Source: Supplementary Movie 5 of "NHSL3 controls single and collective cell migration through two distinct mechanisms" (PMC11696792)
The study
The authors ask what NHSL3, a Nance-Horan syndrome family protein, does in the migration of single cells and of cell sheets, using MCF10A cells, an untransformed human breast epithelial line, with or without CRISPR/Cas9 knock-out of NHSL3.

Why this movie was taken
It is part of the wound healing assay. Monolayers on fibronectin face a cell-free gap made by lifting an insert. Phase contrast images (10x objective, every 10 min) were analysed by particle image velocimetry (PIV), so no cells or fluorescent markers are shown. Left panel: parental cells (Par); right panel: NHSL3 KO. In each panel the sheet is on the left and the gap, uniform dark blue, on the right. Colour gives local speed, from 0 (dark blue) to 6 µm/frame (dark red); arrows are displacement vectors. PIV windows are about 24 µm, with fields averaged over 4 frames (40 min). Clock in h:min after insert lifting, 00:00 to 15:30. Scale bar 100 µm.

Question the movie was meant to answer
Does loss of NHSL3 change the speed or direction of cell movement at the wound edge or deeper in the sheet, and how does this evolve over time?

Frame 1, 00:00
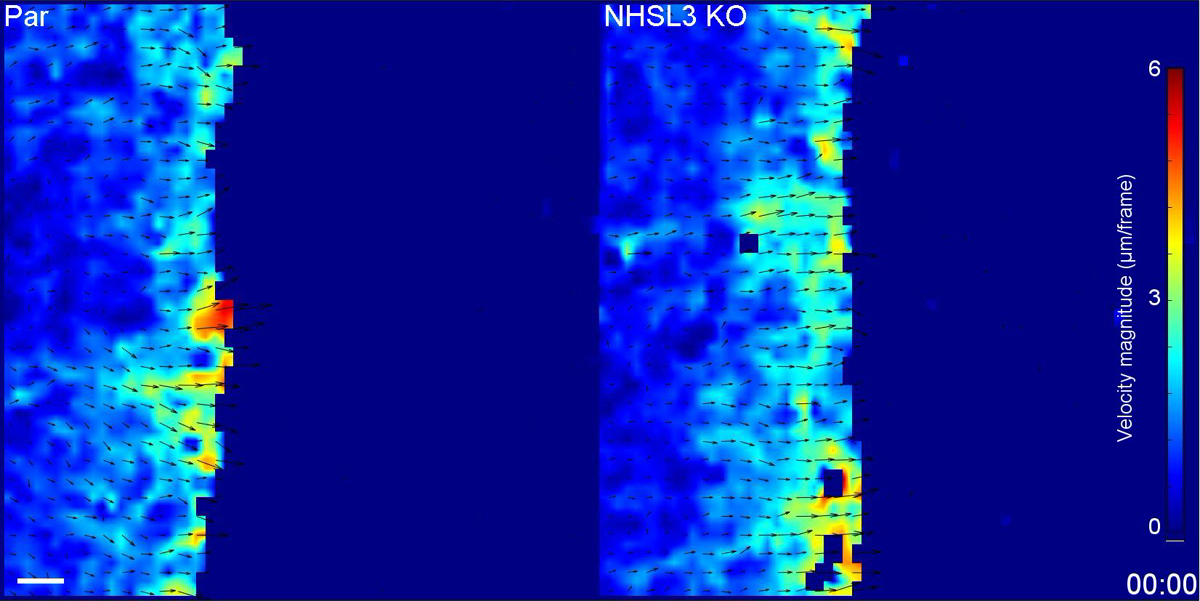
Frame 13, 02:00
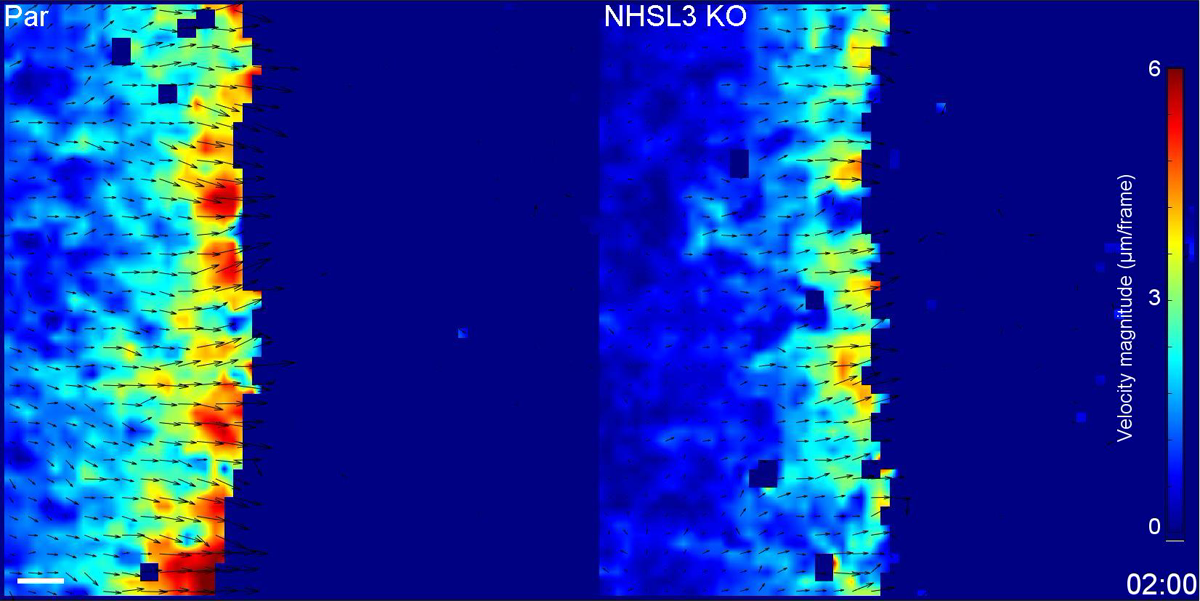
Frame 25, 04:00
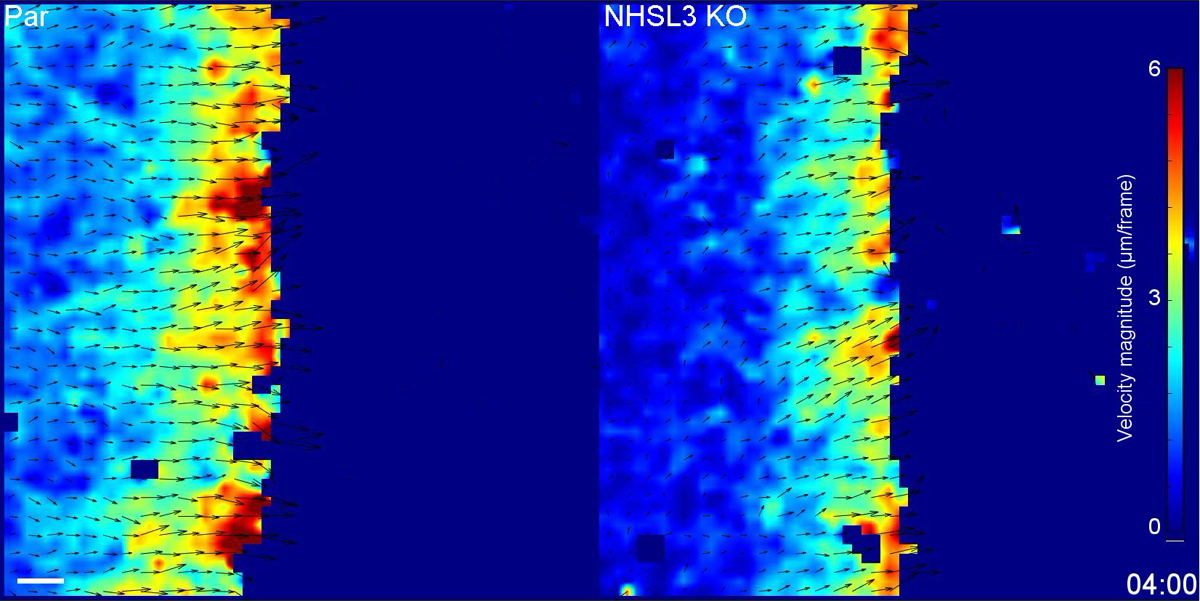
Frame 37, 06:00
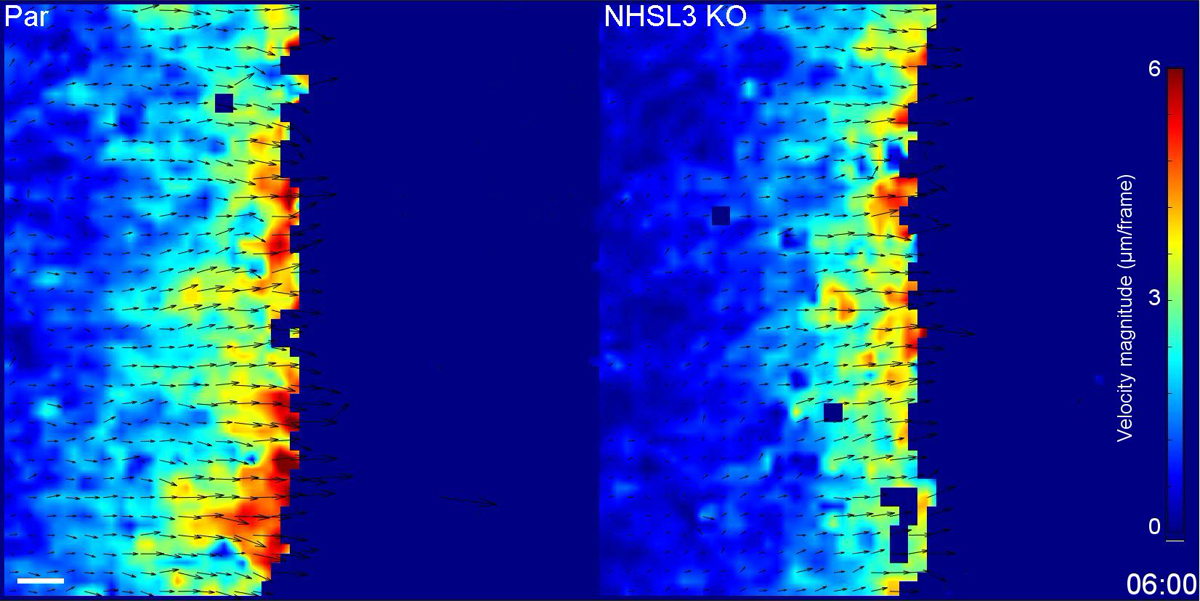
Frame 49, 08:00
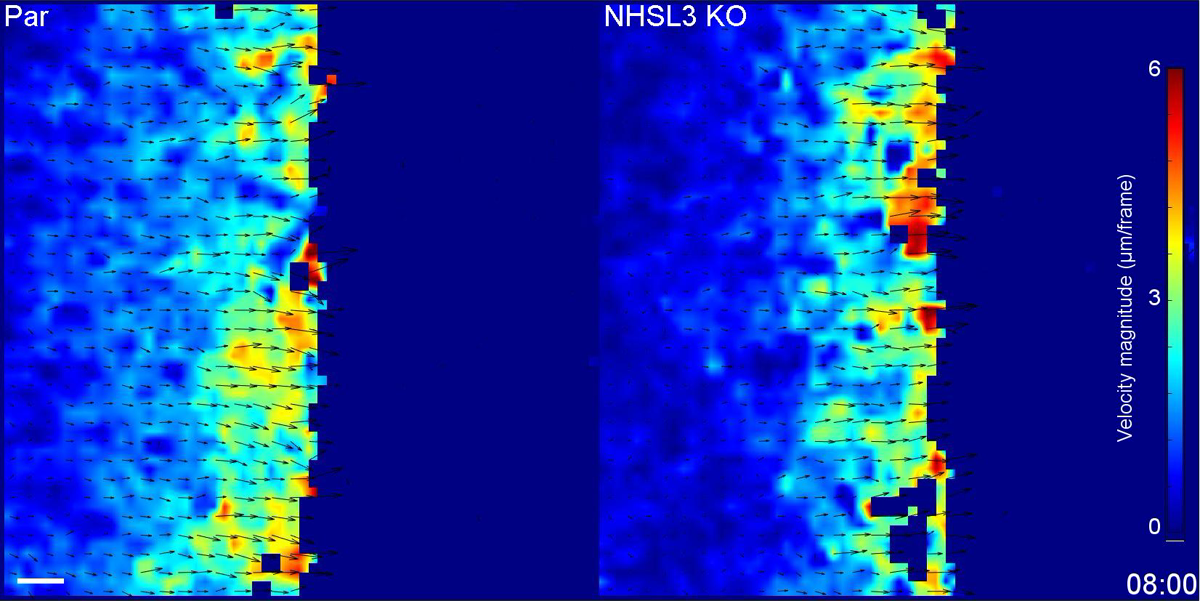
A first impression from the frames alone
The KO edge advances nearly as far as parental although the cells behind supply much less forward motion. Seen: total edge gain is about 380 against 420 µm, yet after 02:00 the KO band above 2 µm/frame is thinner in every two-hour average and cells behind it are nearly still by 12:00-14:00. Established: when rear cells do not follow, the front must cover area by spreading, thinning, dividing or loosening. Inference: NHSL3 loss may separate edge advance from follower recruitment and concentrate stretch near the front. Starting density is the main alternative.

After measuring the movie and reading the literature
Edge keeps pace while cells behind lag
Without NHSL3 the front of a breast-cell sheet advances almost as far as normal while the cells behind follow more slowly, as the authors already report; in this one pair of sheets the tissue near the front is not measurably more stretched.

First, what could not be tested: this movie holds one sheet per genotype and shows no cells, so cell area, density and division, which the idea of concentrated stretch needs, are unmeasured. The stretch test that could be run came out against that idea here.

A sheet entering a gap can cover new area by drawing cells from behind or by widening the cells near its front. The first reader saw the NHSL3 knock-out edge keep pace while the cells behind lagged, and inferred concentrated stretch.

The observation is real in this pair. The edge gains 422 µm in the parental sheet and 374 µm in the knock-out. The two start alike, with fast zones of 126 and 122 µm in the first two hours. After that the knock-out zone is thinner in 77 of 82 frames, and its cells 396 µm back are slower in 78 of 82. The deficit grows from 18% close to the edge to 42% deep.

The inference does not follow, because the knock-out edge and front cells are slower too. Markers started 100, 200 and 300 µm back stretch 3.03, 2.36 and 2.06 times in knock-out, against 3.05, 2.36 and 2.06 in parental. Correcting for direction, or splitting early from late, does not change this. Had the knock-out edge matched the parental advance, the values would have been 3.62, 2.63 and 2.21, so the test responds, but differences below about 10% would escape it. One measurement points the other way: the outermost 60 µm has a steeper gradient in knock-out, where missing vectors are worst.

Other data are mixed. In the phase contrast movie the velocity drop is steeper in two of two knock-out fields, deep slowing is clear in only one, and cells about 200 µm back are not slower. Of four published knock-out curves, two are steeper than parental and two are not. Modest extra strain when front speeds match therefore remains possible.

The source paper states the main point: followers are impaired and leaders are not. It draws this in its model and supports it with 12-field means, closure times, rescue by isoform i2 and loss of rescue without the MENA/VASP site. Two cautions are that both clones carry the same mutation and that i2 restores direction in one supplementary figure but not another. Starting density is unreported; the matched first two hours and the rescue make it a weaker explanation.

What this check adds is narrow: in this pair, a lagging rear did not mean a measurably more stretched front. The finding is real and already reported.

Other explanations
(1) KO puts extra stretch, thinning or division near the front: about 0.2. For: last-60-µm gradient 0.108 v 0.082 per h; Movie 4 steeper in 2 of 2 KO fields; Fig. 2i drop from 64 to 416 µm about 9 Par v 14.5 µm/h KO; Fig. 1f KO2 about 18 v 16. Against: equal marker stretch at 3 of 3 depths; Fig. 1f KO1 about 15 v 16; Fig. 5d about 19.5 v 20 (all read by eye). So 2 of 4 published KO curves are steeper.
(2) Starting density or confluence differs: about 0.2 for this pair, less for the averages. Against: same band before 02:00 (126 v 122 µm), fixed seeding of 80,000 cells, i2 rescue. Density is not reported and could not be measured. In the first stage's refuting test this remains open.
(3) Colour or PIV artefact: about 0.1 for the front value, where vector holes cluster in KO; it does not explain the deep difference.
(4) Field-to-field variation: likely for every single-field size (the two sides of parental Movie 4 differ more than genotypes), unlikely for the published means. Samples were not randomised or blinded.

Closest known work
Nearest: PMC11696792 (the source, opened): same edge-follower split, same movie. Left as new: only the stretch accounting, and it is negative here.
PMC12884785 (passages opened): MCF10A knock-outs, same kind of PIV heat maps; PKN2 KO cells lose the steep front-to-back gradient. Different gene, flatter gradient.
PMC5990758 (passages opened): MDCK without proliferation; velocity depends on local density, velocity gradient treated as strain rate. Supplies the density rival; no NHSL3.
PMC4109844, PMC6110746 (abstracts only): coordination waves; follower mechanics and leader emergence.

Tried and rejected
Extra front stretch in this pair: virtual markers, direction-corrected markers, early and late halves and local gradients all gave no clear difference except in the last 60 µm. Equal edge advance: not exact, about 10% less in KO. Cell size from Movie 4 texture: control zoom 1.3 read as 1.24, and about 17 µm Par v 19-22 µm KO at 8 h and later, but optics differ between panels and the first frame is unlike the rest, so not used. Leftmost-column speed dropped as the main measure. Arrow directions were not decoded, so divergence itself was not computed.

